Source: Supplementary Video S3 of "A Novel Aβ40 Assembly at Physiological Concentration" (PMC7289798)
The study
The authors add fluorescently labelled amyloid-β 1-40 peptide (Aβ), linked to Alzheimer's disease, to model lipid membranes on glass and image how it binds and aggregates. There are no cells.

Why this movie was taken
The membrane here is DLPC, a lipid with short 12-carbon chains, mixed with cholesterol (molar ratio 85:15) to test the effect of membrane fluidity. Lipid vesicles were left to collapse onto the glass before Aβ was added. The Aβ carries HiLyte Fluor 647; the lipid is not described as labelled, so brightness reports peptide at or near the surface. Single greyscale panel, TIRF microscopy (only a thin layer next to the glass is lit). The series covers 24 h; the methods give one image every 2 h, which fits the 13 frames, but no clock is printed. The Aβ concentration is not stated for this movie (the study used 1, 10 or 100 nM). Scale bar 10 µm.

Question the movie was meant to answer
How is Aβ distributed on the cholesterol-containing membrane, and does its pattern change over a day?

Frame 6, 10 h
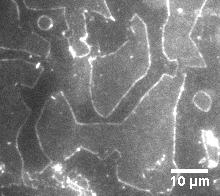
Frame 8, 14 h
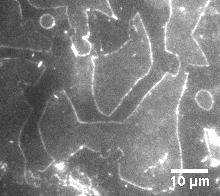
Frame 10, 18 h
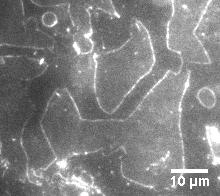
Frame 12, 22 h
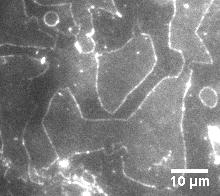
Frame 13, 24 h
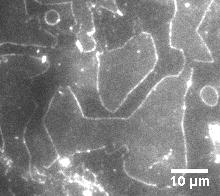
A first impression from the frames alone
Tip retracts about 6 µm with no visible expansion of the patch's other rims. Seen: the tip withdraws in steps between 14 and 24 h, while the remaining contour of the patch barely moves. Established: area should be nearly conserved in a flat isolated bilayer. Inference: lipid may be lost, folded, stored in an upper layer, or passed through a break in the rim. Such one-sided retraction could reveal slow lipid loss on this short-chain membrane, possibly aided by Aβ, but there is no peptide-free control here.

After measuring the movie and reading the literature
Membrane patch loses one lobe; other edges stay
In one amyloid-outlined membrane patch, one pointed arm thins for hours and then pulls back about 6 µm while the patch's other edges stay put, so its outlined area falls by about 6-8% in ten hours, probably because an upper membrane layer shrinks away from pinned edges.

First, what is missing. The lipid is unlabelled and no movie lacks peptide, so neither the fate of the lipid nor any role of Aβ could be tested. The measurement covers one lobe of one patch. Among ten corners, tips and rings compared in the field from 14 to 24 h, this is the only retreat of several µm; six hardly change.

Within that limit the observation holds. After drift correction the tip stays put until 14 h, withdraws 6.3 µm by 20 h, 3.8 µm of it in one two-hour interval, and stops. The other rims then shift on average by less than 0.15 µm. Area falls from 234 to 214-215 µm², and only 1.8 of the 21.3 µm² lost from the lobe appears in the body. Closing the broken left rim differently lowers the loss to 14 µm², still well above the simulated tracing error of about 2.5.

The first reader missed the start. The lobe thinned from 4.4 to 1.9 µm between 6 and 14 h while its tip stayed fixed, and the patch had reached 261 µm² at 4-6 h after growing slightly. When the lobe goes, the ground beneath dims from 139-151 to 116-124 grey levels while two reference areas hold steady, so more than the outline has left.

Area conservation in a flat isolated bilayer is a doubtful baseline. The authors' AFM of small DLPC patches gives about 20 nm, roughly four bilayers. A raised layer can feed the film below or fold at its rim. I infer an upper layer contracting between pinned points. Against this, the patch is not brighter than its surroundings overall, and the gap to its right is brighter than the vacated ground; layer number is therefore a guess from other samples.

In the cholesterol-free movie, 3 of 6 contours lose one side while another arc persists, by eye. The source reports 'growing and shrinking' contours for DLPC and plots their length, but describes this movie only as patch movement, and I found no figure showing it. The nearest opened paper, PMC13217610, shows two-bilayer regions contracting with pinned, polygonal edges, on a cooled lipid without peptide.

An active role for Aβ stays open: another peptide erodes patch edges and Aβ40 deforms supported membrane over similar hours. But an equally bright rim of this patch does not move. What is new is one measured case of a known kind. Labelled lipid and a peptide-free time course would decide.

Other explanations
1. Aβ removes lipid at the edge or loosens its pinning (about 0.15). For: Aβ sits at the rim; Pep-1 erodes POPC patch edges; Aβ40 deforms supported myelin-like bilayer from 8-12 h, lipid extraction inferred. Against: the right rim of the same patch, as bright or brighter, does not move from 14 to 24 h; Pep-1 with cholesterol gave ridges. Needs a peptide-free time course, which does not exist here.

2. Only peptide moved or fell off, not membrane (about 0.08). For: only Aβ is labelled. Against: a bright rim appears where none was, and the vacated interior dims. Needs labelled lipid.

3. Lipid left through the break in the lobe's left rim (about 0.07 as a separate cause). For: the rim is broken from 2 h and smear remains on that side. Against: no region is seen to grow there. It could be a route within the best explanation.

4. Lipid moved into the rest of the patch (about 0.04). Against: body gain is 1.8 of 21.3 µm², within tracing error.

5. Drift, focus, bleaching or display (under 0.01): excluded by masked registration, fixed spots and steady brightness.

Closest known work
PMC13217610 (opened), nearest: label-free imaging of DC15PC layers on glass. Same: two-bilayer regions contract gradually, edges pin at points, patches turn polygonal then jagged, lipid passes to connected single-bilayer regions. Different: driven by cooling through a phase transition, no Aβ or cholesterol, ends in tubes. Also, two-layer regions not connected to single-layer ones kept their area.

PMC12735085 (opened): Pep-1 erodes POPC patch edges; ridges with cholesterol.

PMC10148160 (opened): Aβ40 deforms myelin-like and supported membranes; no patch-edge retraction in the passages read.

PMC5102442 and PMC9097520 (abstract openings only): upper-bilayer rupture with pinning (simulation); patch-edge stability.

PMC7289798 (source, opened): shrinking contours on DLPC.

Left as new: a measured stepwise, one-lobe retraction of one Aβ-outlined DLPC/cholesterol patch.

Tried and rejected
Drift, focus or bleaching as the cause: rejected. Advance of the long rims balancing the loss: rejected, 1.8 of 21.3 µm². Loss created by how the broken left rim is closed: part of it may be, but 14.2 µm² remains. Peptide swept into the right rim: no sustained rise, 98.5 grey levels at 14 h and 91.8 at 24 h, though rims are near saturation. Lipid stored as a brighter interior: not seen, as interior and surroundings rise together, 126 to 132 and 122 to 130. First brightness boxes in the lobe at 14-18 h: dropped, they overlapped the rim; repeated with rim pixels excluded. Summed area over all regions: not attempted, because neighbours leave the field and their rims are open; so loss from the whole field is not shown. Ring area after 6 h fluctuates from 17 to 25 µm², so only its large early fall is used, and the upper-left ring hardly changes (correlation 0.92).

